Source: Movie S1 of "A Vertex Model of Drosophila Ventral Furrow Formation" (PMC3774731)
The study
The authors build a two-dimensional computer model of the ventral cell sheet of the Drosophila embryo, seen from the surface, and compare its simulations with confocal recordings of living embryos in early gastrulation.

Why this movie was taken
It is the live reference recording without a mutation, against which the simulations and a mutant embryo are compared. The embryo expresses Spider:GFP, which marks cell membranes; in this file the membranes appear dark on a light background. Embryos were glued ventral side up and imaged from the onset of gastrulation. It is a single surface view, with the imaging plane 2 µm below the apical surface. The movie has 50 frames, spans 10 min of real time and is played 120 times faster (about 12 s per frame). There is no printed clock or scale bar, and the caption does not say which side is anterior.

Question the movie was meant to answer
Do the outlines, sizes, shapes and positions of the ventral cells change over these 10 min, and if so how, when and in which cells?

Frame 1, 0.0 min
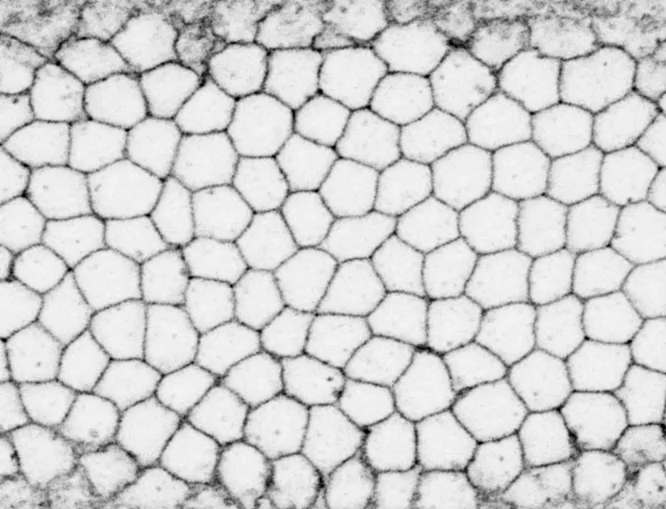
The ventral epithelium of the embryo is a single layer of newly formed columnar cells, joined to their neighbours near the apical surface and lying over the yolk. Spider:GFP outlines their membranes just below that surface. From other work, the cells around the ventral midline are the future mesoderm. There Twist and Snail turn on signalling, including Fog, that drives Rho and myosin II to contract the apical actin meshwork. Adherens junctions pass this pull from cell to cell, so the apices shrink, mostly across the embryo's short axis, and the sheet folds into the ventral furrow [PMC7054018]. In other embryos the peripheral mesoderm cells beside the constricting ones elongate toward them, while lateral ectoderm moves as a compact cohort [PMC4846315]. The movie tests which cells change shape, when, and in which direction, as a reference for the model and the mutant. Only about ten cell rows fit in view and the contractile primordium is about 12 cells wide [PMC8284804], so most visible cells are probably future mesoderm.

At this moment the sheet looks essentially unconstricted. The cells are closely packed polygons, mostly five- or six-sided and nearly as wide as long, and no band of narrowed cells marks the midline. Apical areas vary modestly, with small cells scattered among large ones, which probably reflects packing rather than organised contraction. Along both lateral margins the outlines blur, probably because the embryo curves away and the flat optical section grazes the apical surface there.

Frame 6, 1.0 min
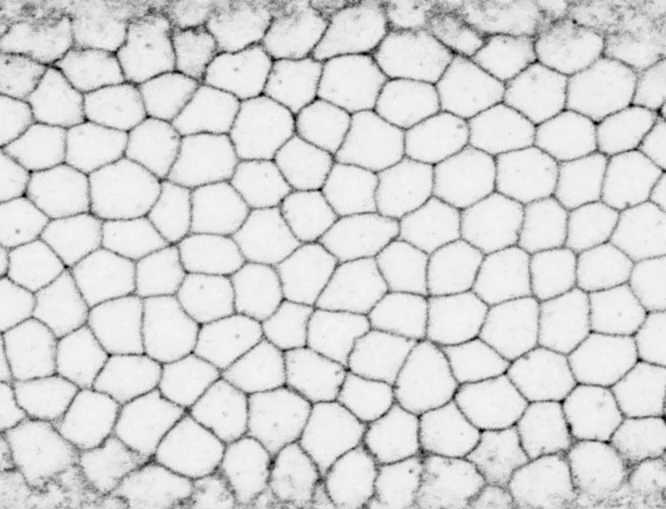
The ventral sheet is already converging slightly in this first minute, although no narrowed band has formed near the midline. Cells on both flanks move inward by about a tenth of a cell width each, closing roughly 4% of their separation, while cells near the midline hardly move and the sheet lengthens by about 1%. Opposite movement on the two sides argues against drift. A small change in embryo height could add to it, because columnar cell axes lean toward the embryo's centre, so the cause is not settled.

Several central rows become about 5% shorter across the embryo, but the far rows on one flank do not, which a pure height change would not explain easily. Apical area falls by only a few percent on average and unevenly: some cells lose more than 5%, others nothing. This is probably weak apical tension on top of local fluctuations, since individual edges also bend and tilt. In other studies of ventral furrow formation, apical contraction comes in pulses that may or may not be stabilised [PMC7054018], but myosin is not visible here, so that link is a guess.

The same cells can be followed throughout. More marginal cells now have closed outlines, which fits either inward movement or a height change.

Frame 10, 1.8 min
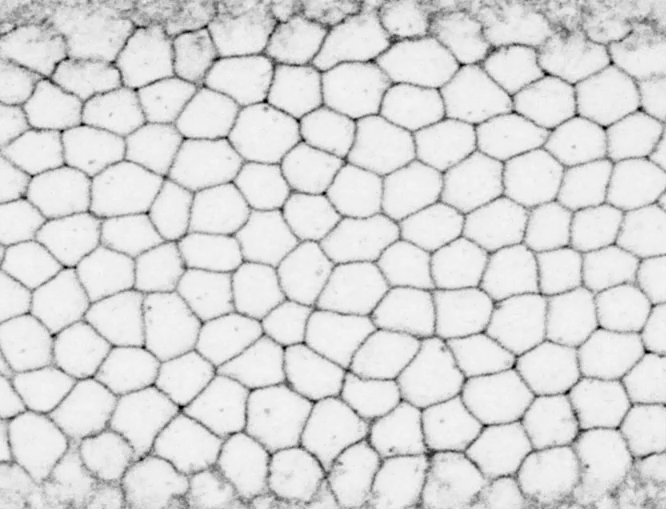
The ventral sheet keeps converging at about the pace of the first minute: cells on both flanks draw toward the midline, closing roughly another 4% of their separation, while the sheet lengthens by nearly 2% along the embryo. Several midventral cells have become flatter and wider, some with pointed ends. Because the movement is gradual and opposite on the two sides, it is more likely a tissue movement than local fluctuation.

It is probably early, weak apical tension transmitted across junctions, since stronger pull across the short axis would flatten cells this way. Apices are also shrinking slightly. Midventral cells lose 2 to 3% of their area in this interval and about 7% since the start, so lengthening does not fully compensate for narrowing. No constricted band has formed. More flank cells show closed outlines, which fits cells being drawn toward the imaging plane, though a change in embryo height could also contribute.

Local fluctuations continue: one edge between two midventral cells buckled and then straightened within about half a minute, suggesting low or briefly unbalanced tension there. Apart from very short edges around a few four-cell contacts, the cells I can trace keep their neighbours, so shape change accounts for most of what is seen.

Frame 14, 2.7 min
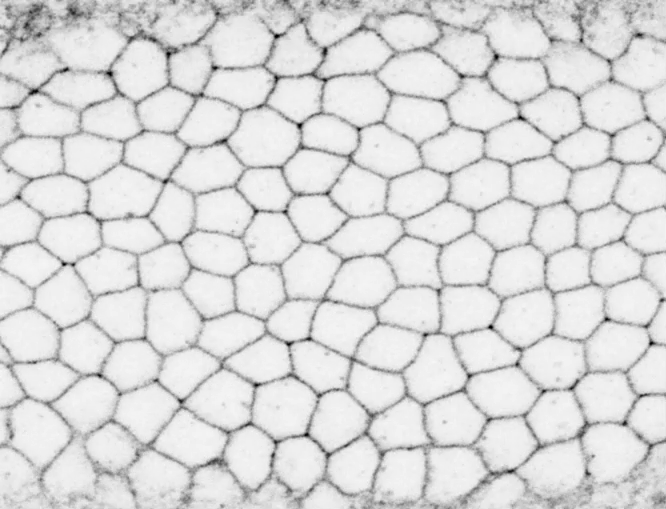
The ventral sheet keeps converging on its midline, slightly faster than before: flank cells close about 5% of their separation while midventral cells move little. Opposite movement on the two sides argues against simple drift of the embryo.

Cells across the central rows become about 4 to 7% shorter across the embryo but only 1 to 2% longer along it, so narrowing is mostly not offset by lengthening. Apical area therefore falls, by about 3 to 8% in this interval and by a tenth since the start, and roughly seven in ten central cells have lost more than 5%. No sharply constricted band has formed, so the loss is broad and shallow. This fits tension rising across the short axis, probably from early actomyosin contraction passed through junctions, with the long axis resisting shortening. In other work the mesoderm carries its highest tension along the long axis, which would hinder shortening there [PMC7054018]. Myosin is not visible, so its contribution is inferred.

Nearly all traceable cells keep their neighbours, pointing to shape change rather than intercalation, but one short junction lying across the embryo has almost collapsed to a four-cell contact. More flank cells show complete outlines, as expected if the sheet is being drawn inward, but I see no convincing stretching in them yet.

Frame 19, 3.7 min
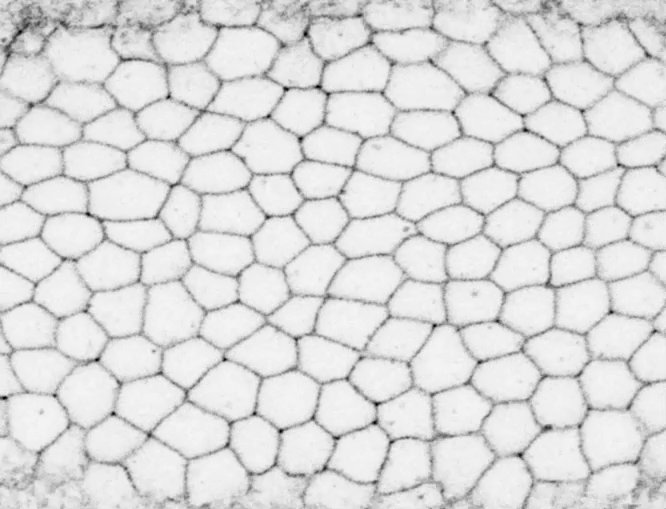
The ventral sheet narrows faster toward its midline: flank cells close about 7% of their separation in this minute, against about 5% in the previous interval. Those near the midline barely shift, and more cells with closed outlines enter at both margins.

Apical area is falling across the whole central region, though unevenly. Central cells become about 6 to 10% shorter across the embryo with almost no lengthening, and have lost about a fifth of their starting area. More than eight in ten have lost over 5%. A few large cells resist: they lengthen by about a tenth as they flatten, so their area hardly changes. Toward one end of the visible midline, cells are slightly ahead, with about a quarter of their area gone. The mixture fits contraction that differs from cell to cell, with weaker cells yielding to their neighbours' pull. Without a myosin signal that remains a guess.

No continuous constricted band exists yet. Two four-cell meeting points near the midline persist without resolving, and a third has formed where a junction across the embryo collapsed, so I still see no completed exchange among the central cells. The outermost readable cells move inward without clear stretching.

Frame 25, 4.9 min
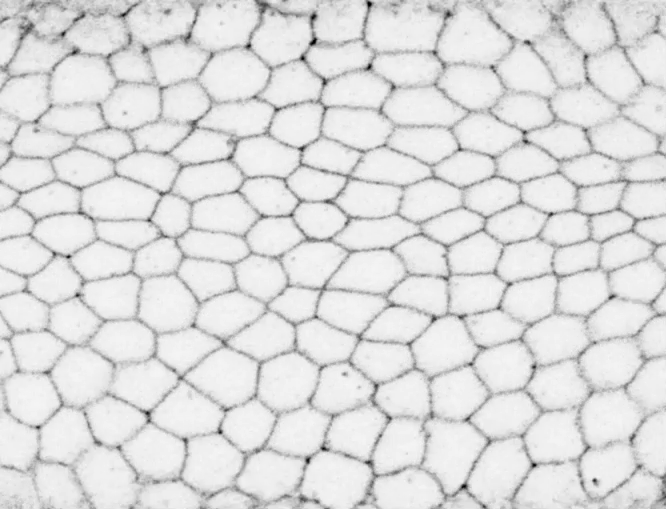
The ventral epithelium now shows clear regional differences: cells in a broad band around the midline lose apical area, while the outermost rows mostly move inward as intact polygons. Flank cells several rows out on each side approach one another by about 11% of their separation, steadily rather than in one jump. Many midventral cells shorten by about 10 to 15% across the embryo, whereas the sheet lengthens only 1 to 2% along it. Nearly every central cell has now lost at least a tenth of its starting area, and about a quarter on average, so the shrinkage seen at 3.7 min has deepened.

The response remains uneven: flat, pointed cells lie beside rounder ones, and one side of the band is flatter than the other. Cells toward one end of the visible midline are ahead, having lost about a third of their area against a fifth to a quarter elsewhere. This probably reflects anisotropic tension from uneven actomyosin contraction, though some cells may be passively deformed. The persistent four-cell contacts have not resolved, so I see no completed intercalation. Outer cells on one flank keep their size, while those on the other lose about a tenth. Neither side shows consistent stretching, and no furrow is visible.

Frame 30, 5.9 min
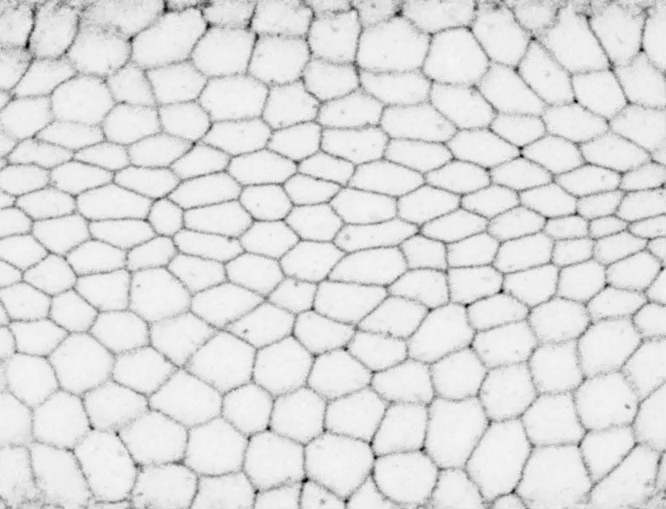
The ventral epithelium is converging slightly faster: flank cells on opposite sides of the midline close about 11% of their separation in one minute, compared with a similar amount over the longer previous interval. Midventral cells keep flattening across the embryo and no longer lengthen; they shorten by 2 to 3% along the long axis too. Their apices are down to about 60% of the starting area. Flat, pointed cells now form a band several rows wide along the visible sheet, still more pronounced on one side. Constriction is probably becoming more widespread as actomyosin tension builds, although some flattening could be passive.

Membranes in the band remain sharp, so the apices are still near the imaging plane and no furrow has formed. One short junction collapses almost to a point and reopens between the same neighbours. Elsewhere four-cell contacts begin to give way: at one of the older ones near the midline, and at others toward the flanks, short new edges start to form along the long axis. They are still too short to call completed exchanges. A few outer cells on one flank look drawn out obliquely toward the midline, a possible first sign of stretching; most flank cells keep their shape.

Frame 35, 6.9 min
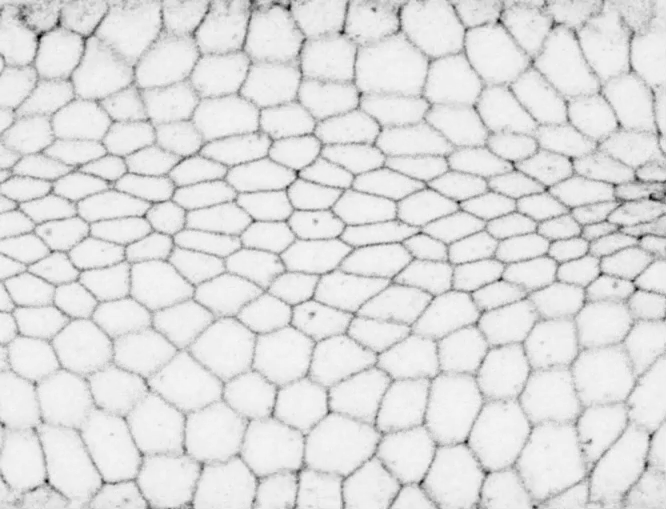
The mesoderm primordium now constricts most strongly at one end of the visible midline. Cells there collapse from flat polygons into narrow slivers with about 40% of their starting area, while cells farther along the band flatten more moderately and keep 50 to 60%. The tight end's cells also shorten along the embryo, whereas mid-band cells stay about as long as at the start or slightly longer. The lead builds on the small one at 4.9 min; membrane haze appears there at about 6.1 min and is obvious by 6.5 min. The haze inside these apices probably means that slack apical membrane is wrinkling, or that the apical surface is starting to dip into the optical plane. That could be an early sign of furrowing, but no groove is visible.

Flank cells close about another 12%, and 14 to 15% beside the tight end. Several outer cells on both flanks are now longer toward the midline, which supports the possible stretching noted at 5.9 min. This suggests they yield passively to pull passed through junctions. Large polygons persist just outside the band.

Neighbour exchange now contributes a little. One four-cell contact, left where a junction across the embryo collapsed, opens a new edge along the long axis between cells that were previously apart, and an older midline contact lengthens in the same direction. Strongly flattened cells may simply lose their shortest edges.

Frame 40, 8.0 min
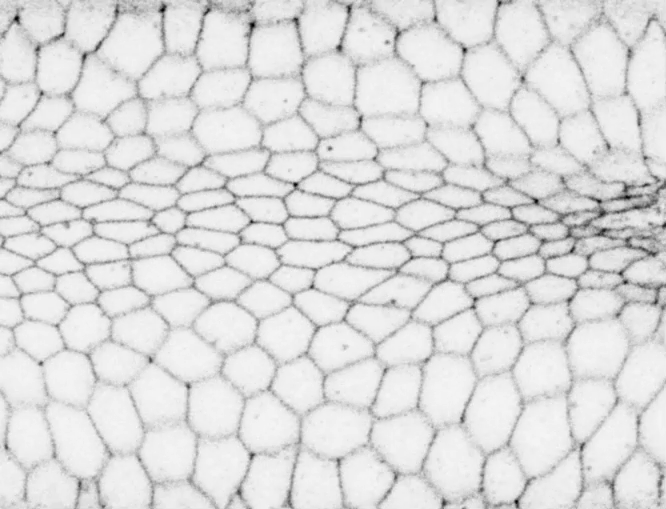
The mesoderm primordium's zone of strong constriction is spreading from the tight end. By about 7.6 min slivers span several rows there, and by 8.0 min they reach about two cell lengths farther along the midline. Farther away the band flattens more modestly: cells lose about a fifth of their area in this minute, mostly by narrowing across the embryo, against about 30% near the tight end. Tension is probably building progressively from that end, though local curvature could contribute.

Flank cells near the tight end close roughly 15% of their separation, against 12 to 13% elsewhere, so convergence differs less along the embryo than cell area does. On one flank they lengthen and slant toward the slivers, which strengthens the case for passive stretching. Between them and the slivers, a row of hazy cells has lost crisp borders, probably because their apices slope down into the optical plane, suggesting a shallow depression. Wrinkled membrane could look similar, and no open groove is visible.

Both older four-cell contacts near the midline have now resolved into clear edges. Farther out in the band, one exchange is completed: two cells lying one behind the other along the embryo have lost contact, and the cells on either side of them now share a new edge. Such exchanges bring cells together across the embryo, in the same sense as the tissue's narrowing.

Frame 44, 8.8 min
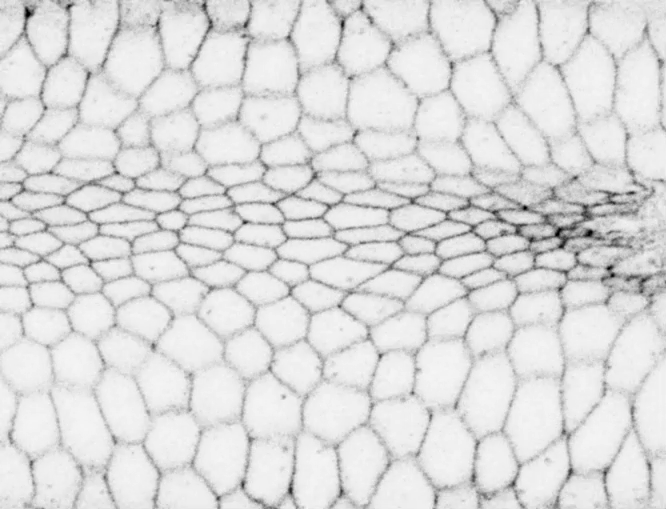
The mesoderm primordium is probably starting to fold at its tight end. Over this interval the most constricted apices there lose readable outlines, leaving pale, streaky membrane with a hooked margin on one side. This is what I would expect if the surface has sunk below the fixed optical plane, so a shallow groove is likely, though one plane at the edge of the view cannot show depth.

Next to it, the strongly constricting zone advances by roughly one cell length: small polygons collapse, fill with haze and develop dense membrane clumps, probably excess apical membrane gathering. Farther along, the band keeps flattening moderately, and typical midventral cells are down to about a third of their starting area.

Opposite flank cells close roughly another 10% of their separation, so convergence is steady, not accelerating. Cells nearest the tight end remain elongated toward it, fitting passive stretching. The sheet also shortens by about 3% along its length, more than in the previous two minutes, so contraction is probably pulling on both axes.

Two more neighbour exchanges become visible, one on each side of the band. In each, a junction across the embryo has vanished and the cells from either side now share an edge. They remain a small minority of the traceable contacts.

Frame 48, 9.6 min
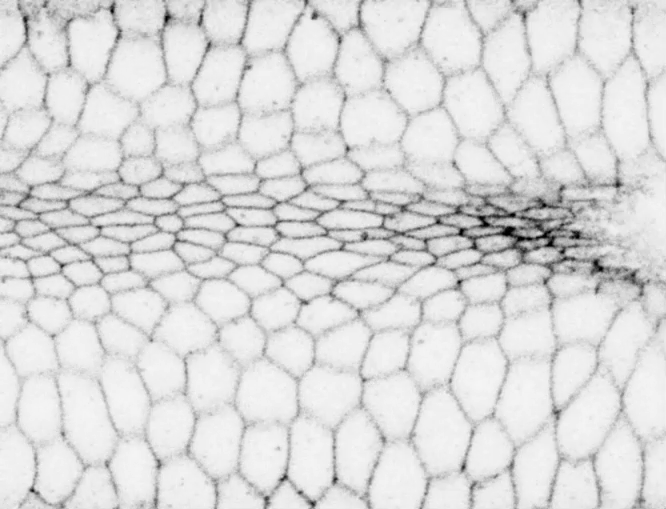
The mesoderm primordium is now very probably invaginating at its tight end, which strengthens the shallow-groove reading from 8.8 min. Membrane that was streaky there largely vanishes, leaving a pale gap that widens and extends along the midline by roughly one cell length. The optical plane probably now lies in the space above the sunken apices; depth itself is still not visible. At the rim, flank cells lose crisp inner borders, as expected if their apices bend over the lip.

Strong constriction advances just ahead of the gap. Neighbouring polygons flatten into slivers, and one hazy apex gathers a dense membrane clump by 9.4 min, while older clumps persist. Farther along, cells flatten moderately but stay sharp.

Flank cells still close about 11% of their separation. Elongation toward the midline is no longer confined to the tight end: most of the large outer cells now in view, on both flanks and along the whole band, are longer toward the midline than along it. Tracked ones narrow along the embryo as they lengthen, so their apical area changes little. From other work, peripheral mesoderm cells behave this way beside the constricting ones [PMC4846315], so many of these are probably mesoderm rather than ectoderm. The sheet shortens by perhaps another 2 to 3% along its length. One further exchange completes in the band beside the strongly constricted cells.

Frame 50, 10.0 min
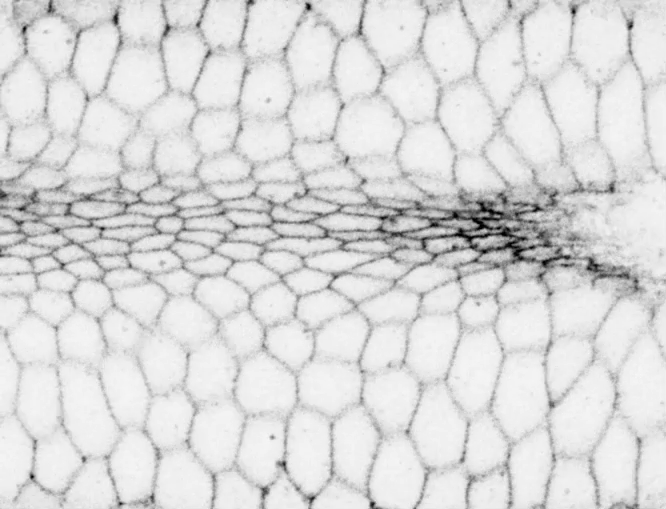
The mesoderm primordium keeps folding from its tight end, and the pale gap, where the apices have probably sunk below the optical plane, spreads slightly along the midline. Just ahead of it, slivers that were still separate polygons at 9.6 min become hazy and streaky, and the densest membrane shifts by roughly one cell length away from the gap. Constriction therefore still precedes sinking, cell row by cell row.

Cells at the opposite end of the visible band also flatten, and their membranes become denser and hazier on one side. This may be a second site of strong constriction, but it sits at the edge of the view and spans only a few frames.

Flank cells close another 5 to 6% of their separation in under half a minute, so the pace holds. A compact cell at the band's border flattens by about a fifth. Another near the midline still looks round, but it began almost twice as long across the embryo as along it and has shrunk to about a fifth of its starting area, so it has constricted like its neighbours. Large flank polygons persist, most of them elongated toward the midline. Over these 10 min shape change dominates, with a handful of neighbour exchanges adding to the narrowing.

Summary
The ventral epithelium folds because future mesoderm cells shrink their apices while adherens junctions pass the pull to their neighbours. From other work, Twist and Snail drive this through Fog, Rho and myosin II [PMC7054018], none of which is visible here. At 0.0 min, the sheet is made of nearly isotropic polygons. Convergence is already measurable by 1.0 min (about 4% across the embryo), speeds up to roughly 11% per minute by 5.9 min, and then stays near 12 to 14% per minute. Midventral cells gain only a few percent in length while narrowing, so area falls early and broadly: by about a tenth at 2.7 min, a fifth at 3.7, a quarter at 4.9, half at 6.9 and three quarters by 10.0 min. Cells at one end of the visible midline lead from about 4 to 5 min, collapse into slivers from about 6.5 min, and this zone spreads along the band. From 8.8 min the tightest apices lose their outlines, leaving a pale gap by 9.6 min, very probably because they have sunk below the optical plane. Meanwhile the outer flank cells stay large and most become elongated toward the midline, probably stretched passively.

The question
The movie answers yes, clearly for outline, size, shape and position. Midventral cells narrow to about a third of their starting width across the embryo but keep about 75 to 80% of their length (compare 0.0, 5.9 and 10.0 min). Flank cells on both sides move inward throughout. Outer ones lengthen toward the midline and narrow along the embryo, losing little area (6.9 to 10.0 min). In other embryos this is how peripheral mesoderm behaves, while lateral ectoderm moves as a compact cohort [PMC4846315], so many are probably mesoderm. Constriction is strongest at one end, but the whole band takes part. Most cells keep their neighbours, with at least five completed exchanges between about 6 and 9.6 min. The answer is partial for invagination depth, true surface area on sloping apices, force, and which end is anterior.

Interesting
First, strong constriction and then sinking advance along the midline from one end. In other embryos the furrow forms deeper in the mid-region and propagates toward both poles although myosin and apical constriction are uniform along the axis [PMC9187723]. Here cell area is itself graded, from about 4 to 5 min, so mechanical recruitment, a graded signal or embryo curvature could all contribute. The spread is clear, its cause uncertain. Myosin imaging with z-stacks, plus laser cuts ahead of the front, could separate these.

Second, one cell near the midline looks compact and round among flat neighbours (5.9 to 10.0 min), yet it constricts as much as they do. It started nearly twice as long across the embryo as along it, so the same narrowing left it round. Starting shape may therefore explain part of the patchiness. I am fairly sure of this cell, less of the general rule; comparing starting and final shapes of all tracked cells would test it.

Third, junctions lying across the embryo shrink to four-cell contacts, some lasting minutes, and several then open along the long axis and bring cells from either side together. One short junction instead nearly closed and reopened (by 5.9 min). The exchanges may be passive results of extreme flattening or driven by junctional myosin. Earlier time-lapse studies report that ventral mesoderm cells maintain their positions during apical constriction [PMC8284804], so such events are probably a small addition. Confidence in the exchanges is high where outlines are sharp, low about their cause; E-cadherin and myosin imaging with local ablation could test it.

